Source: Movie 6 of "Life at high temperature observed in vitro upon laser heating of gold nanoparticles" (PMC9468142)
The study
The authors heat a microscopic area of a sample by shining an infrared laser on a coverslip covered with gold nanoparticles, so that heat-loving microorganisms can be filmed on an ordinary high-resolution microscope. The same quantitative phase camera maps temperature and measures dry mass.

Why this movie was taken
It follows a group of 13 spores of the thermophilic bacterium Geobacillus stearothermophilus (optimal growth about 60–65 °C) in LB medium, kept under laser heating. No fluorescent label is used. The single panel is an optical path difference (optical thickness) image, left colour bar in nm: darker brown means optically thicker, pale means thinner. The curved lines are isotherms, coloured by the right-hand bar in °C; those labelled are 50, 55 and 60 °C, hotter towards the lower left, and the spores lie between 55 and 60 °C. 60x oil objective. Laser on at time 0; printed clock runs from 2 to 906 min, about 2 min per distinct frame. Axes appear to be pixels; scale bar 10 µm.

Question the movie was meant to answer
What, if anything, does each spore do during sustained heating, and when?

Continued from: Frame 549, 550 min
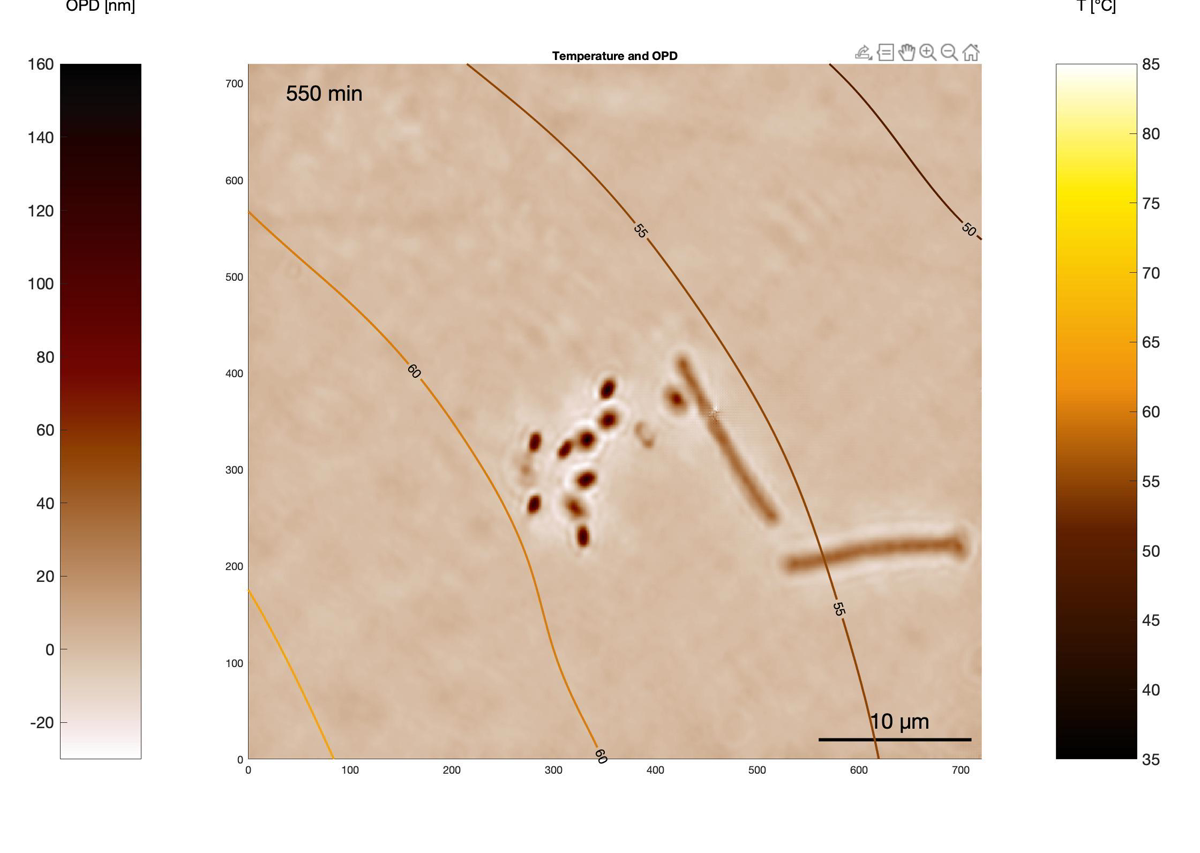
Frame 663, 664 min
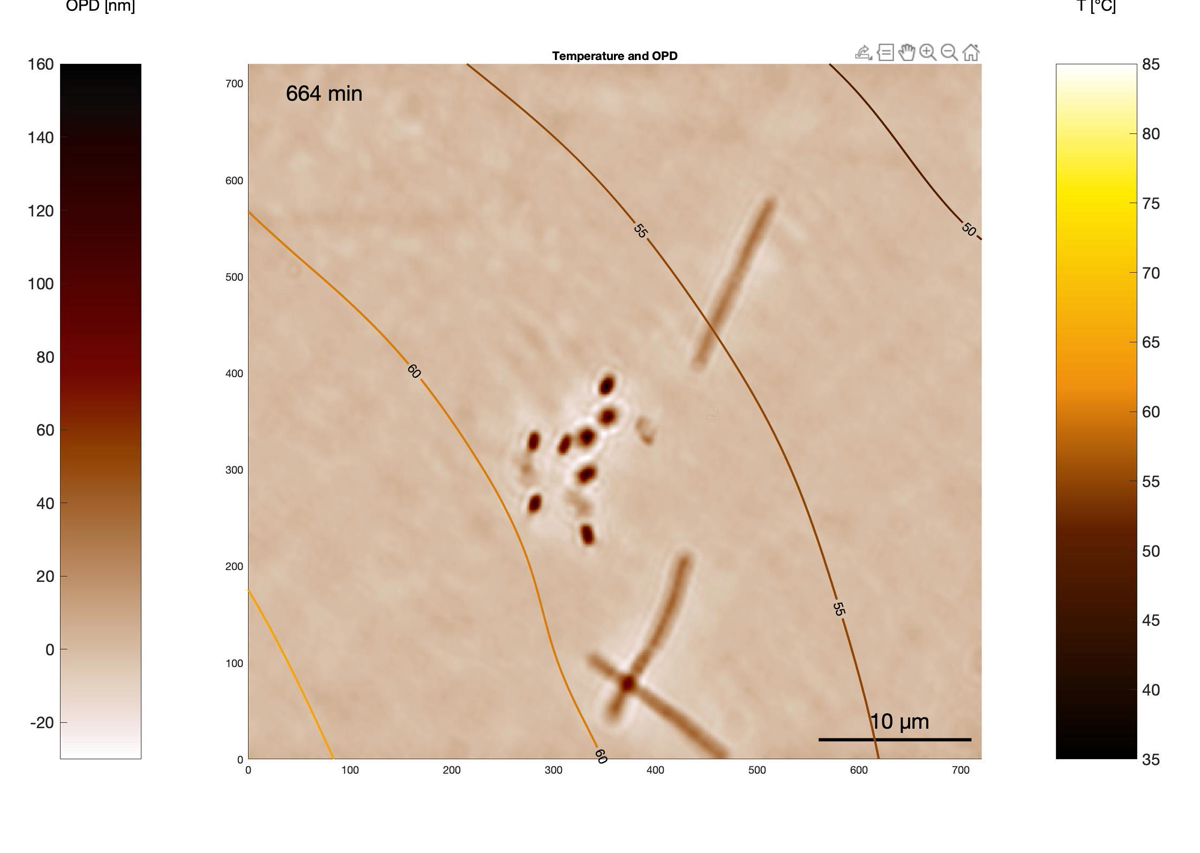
A fourth spore, inside the cluster, has founded a lineage. Hydrated since about 496 min, it gained mass with a doubling of about an hour, was visibly elongated by about 582 min and had a clear outgrowth by 606 min. It reached about 7 µm at 626 min and 13–14 µm at 646 min, bent sharply at mid-length, and parted by 658 min into two rods of 10–12 µm that left the site and now cross nearby. Doubling in roughly 20–25 min matches the earlier founders. A faint husk at the site is probably the shed coat.

The third lineage went from two rods to four of about 10 µm by 572 min, its sisters hinged pole to pole. At least six were crossing by 588 min, then most left the field. The remaining rod probably belongs to this lineage.

The cooler-side spore drifted past the new rods at 550–554 min, still thin, and was gone by 556 min. It had probably germinated, because its core density dropped about 40 min before it came loose, but it had shown no outgrowth and its fate is unknown. Eight spores remain compact and dense after 11 h at similar temperature, so lag remains highly individual.

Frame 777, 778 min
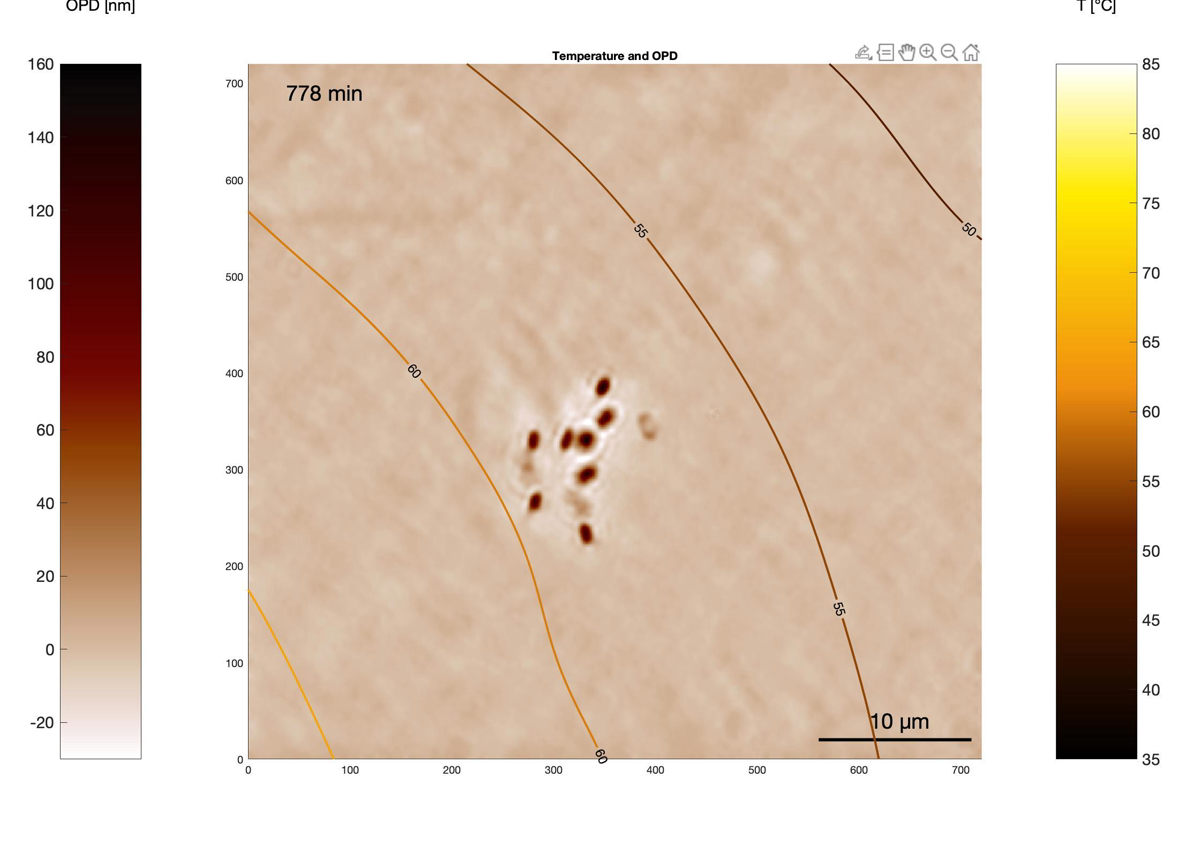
The vegetative cells of the third and fourth lineages have dispersed from the imaged area, leaving eight dormant spores and three abandoned coats. Before leaving they were still growing and separating: one long rod had parted by 672 min into two of about 6–7 µm, and another lengthened from about 8 to 10.5 µm between 690 and 700 min and had parted by 702 min. By 722 and 740 min only single rods of about 6–7 µm were visible, and none remained at 758 or 778 min. I see no cell fade in place or leave debris, so dispersal fits better than lysis. The blurred, doubled rods at 702 min probably moved during image averaging. Cells swimming or diffusing beyond the heated spot probably stop growing in cooler medium, so few would repopulate it.

Several late rods are only 4.5–7 µm, shorter than most earlier ones. Because rods that can be followed elongate at about the earlier pace, more complete separation of chains explains this better than slower growth.

The rod touching the cluster at 740 min was probably a visitor: all eight spores stayed dense. It stayed until at least 754 min, by when it was about 10 µm long with a gap at mid-length. One spore merely shifted toward its central neighbour. Survivors in the same warm medium as the founders suggest deep dormancy, though inviability is possible.

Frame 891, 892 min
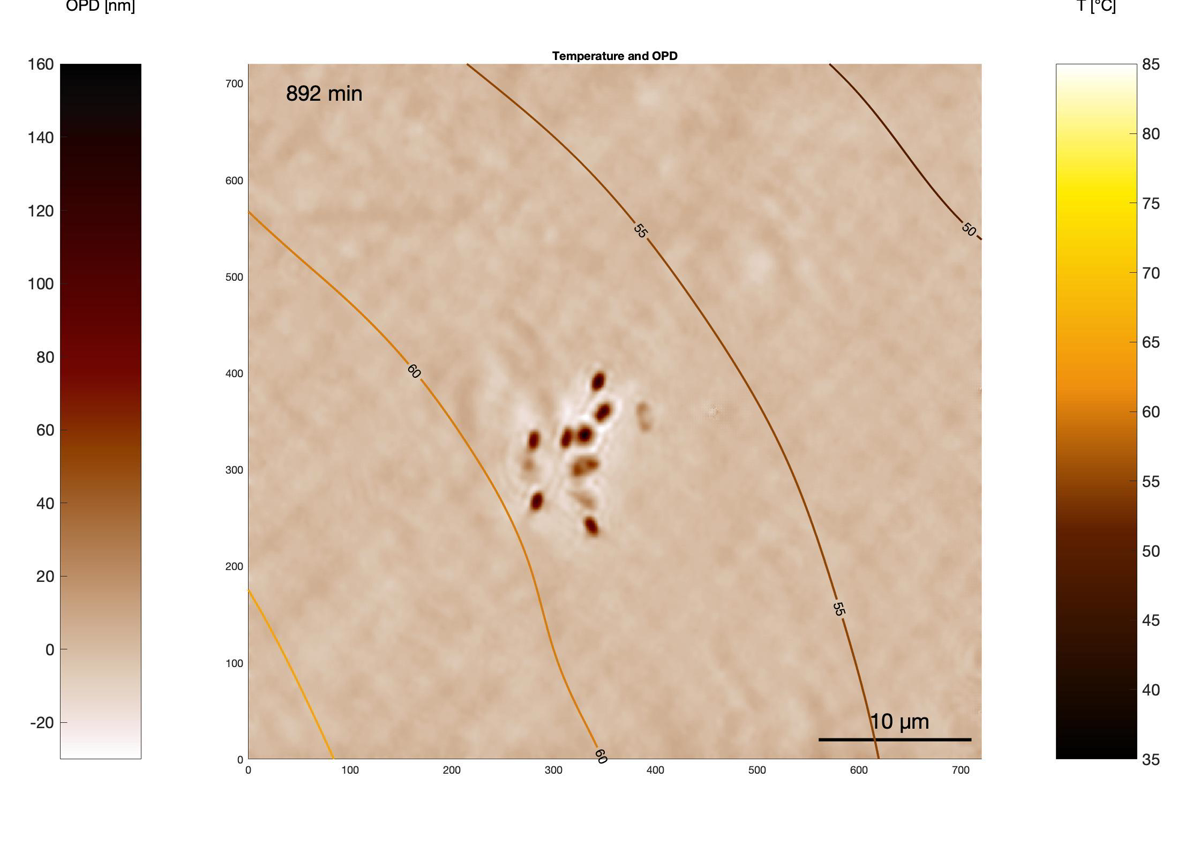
A fifth spore, just hotter-side of the cluster's central spore, has germinated after about 13.6 h of heating. It was still compact and dense at 814 min, lost over a quarter of its peak optical thickness by 816 min and about 40% by 826 min, and stayed thin and patchy while its neighbours remained dense. This abrupt, one-way change in a single spore fits dipicolinate release, cortex digestion and core hydration. From about 850 min its mass rose slowly, and between 874 and 892 min it broadened from about 1.5 to over 2 µm and became irregular, probably as the new cell begins to push through its coat; no rod is clear yet. Earlier founders took about 75–95 min from thinning to outgrowth, so most of the delay lies before hydration, perhaps in slow activation of the germinant receptors.

This spore shows that long dormancy here need not mean inviability. The other seven remain dense. The cluster shifted slightly and the outer coat swivelled, so both are loosely attached. No vegetative cells have visibly returned, so the earlier lineages have not recolonised this site.

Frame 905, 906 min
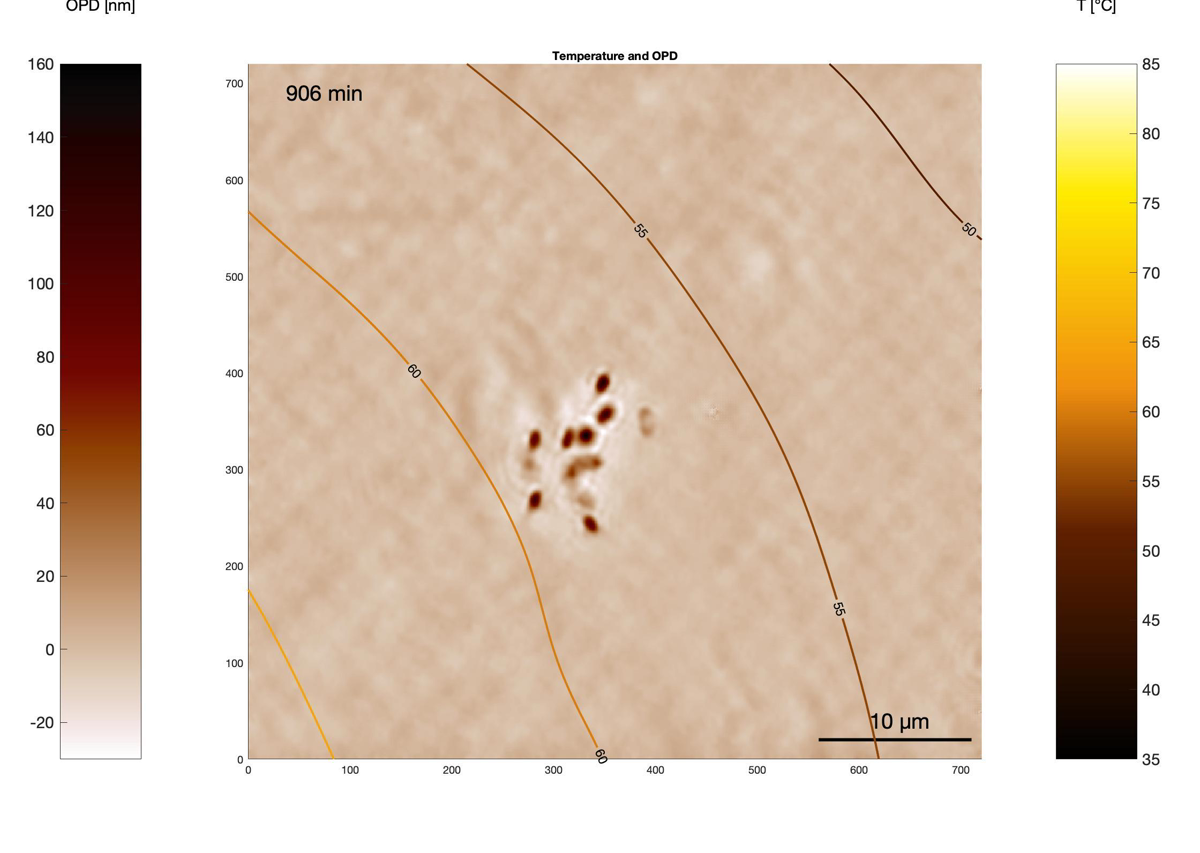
The fifth spore has moved from hydration into outgrowth, about 15 h after heating began. Its body lengthened from about 2 to nearly 3 µm in 14 min and became a thin, curved short cell by 898–906 min, still beside the central spore. This is the outgrowth suspected at 892 min, and it came about 80 min after the core thinned at 814–816 min, much like the earlier founders. The curve probably means that the new cell is still held by its split coat, although pressing against neighbours could also bend it. No septum or separation is visible, and the interval is too short for a reliable doubling time.

The nearby coat changed shape slightly and the outer spores shifted by a few tenths of a micrometre, perhaps nudged by growth. Seven spores remain dense. Of the original 13, five have grown out, and one more probably hydrated before it left the field. Since they shared medium and similar warmth, spore-to-spore differences in dormancy probably set the lag.

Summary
Each *G. stearothermophilus* spore keeps a dry, dense core dormant until it germinates. The core then hydrates and loses optical thickness, and a rod grows out of the coat. At 55–60 °C in LB, six of 13 spores showed an abrupt, lasting loss of roughly 30–40% of their optical thickness, at about 84, 171, 376, 496, 512 and 815 min. Five of these grew out: the first was seen as a rod at 170 min, having elongated earlier while upright; the second had a short outgrowth by 266 min, the third by 456–462 min, the fourth by about 582–606 min and the fifth by about 898–906 min. The sixth, which hydrated at about 512 min, drifted away by 556 min without visible outgrowth. The first four founded lineages that doubled about every 20–30 min; the fifth was too young to measure. Rods elongated as chains, bent at mid-length and parted, probably where autolysins cut completed septa. Daughters then dispersed, leaving no vegetative cells in view by 758 min. At 906 min seven spores remained dense, with three probable abandoned coats.

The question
The movie answers this largely: hydration can be dated to within a few minutes, and outgrowth to within about 20 min. Six of 13 spores germinated, between about 84 and 815 min; five were seen to grow out, and seven stayed dormant-looking. The frames at 174, 286, 550, 664 and 906 min show founders or their lineages; 2 and 906 min show the start and end. Tilt and focus also made spores look thin early on, but those spores recovered, whereas hydrated ones did not. The first germination is the least certain because that spore overlapped a neighbour. The third founder moved far between frames, but its length and coat-bearing pole support its identity. The movie cannot tell deep dormancy from death in the remaining spores, nor, without an unheated control, show that heating triggered germination.

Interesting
1. Time to hydration varied about tenfold, yet hydration itself took minutes and the four measurable lineages grew at similar rates. Similar patterns are known: single *G. stearothermophilus* spores have variable lags but release dipicolinate in 1–2 min [PMC3772816], and *B. subtilis* spores vary far more in when germination starts than in how long it lasts [PMC3607599]. Variability therefore probably lies in leaving dormancy, perhaps in receptor number or activation. I am confident of the pattern but not the cause. Test: film many spores with and without prior heat shock, or with receptor mutants.

2. All five founders took roughly 75–95 min from hydration to visible outgrowth, whatever their lag. Their optical mass rose during this time, doubling in about 60–100 min against about 25 min later. This suggests a fairly fixed period of slow metabolic restart rather than a coat that merely blocks a ready cell. Confidence is moderate, because spores are few and focus affects mass. Test: track dipicolinate release by Raman microscopy alongside dry mass, and vary nutrients or decoat the spores.

3. Sister chains separated nearly synchronously, and later rods were often shorter although growth had not clearly slowed. Septa may form well before wall cutting, with separation changing over successive generations. Confidence is moderate for synchrony and low for the trend, because cells left view. Test: membrane-stain septa in confined cells and compare autolysin mutants.

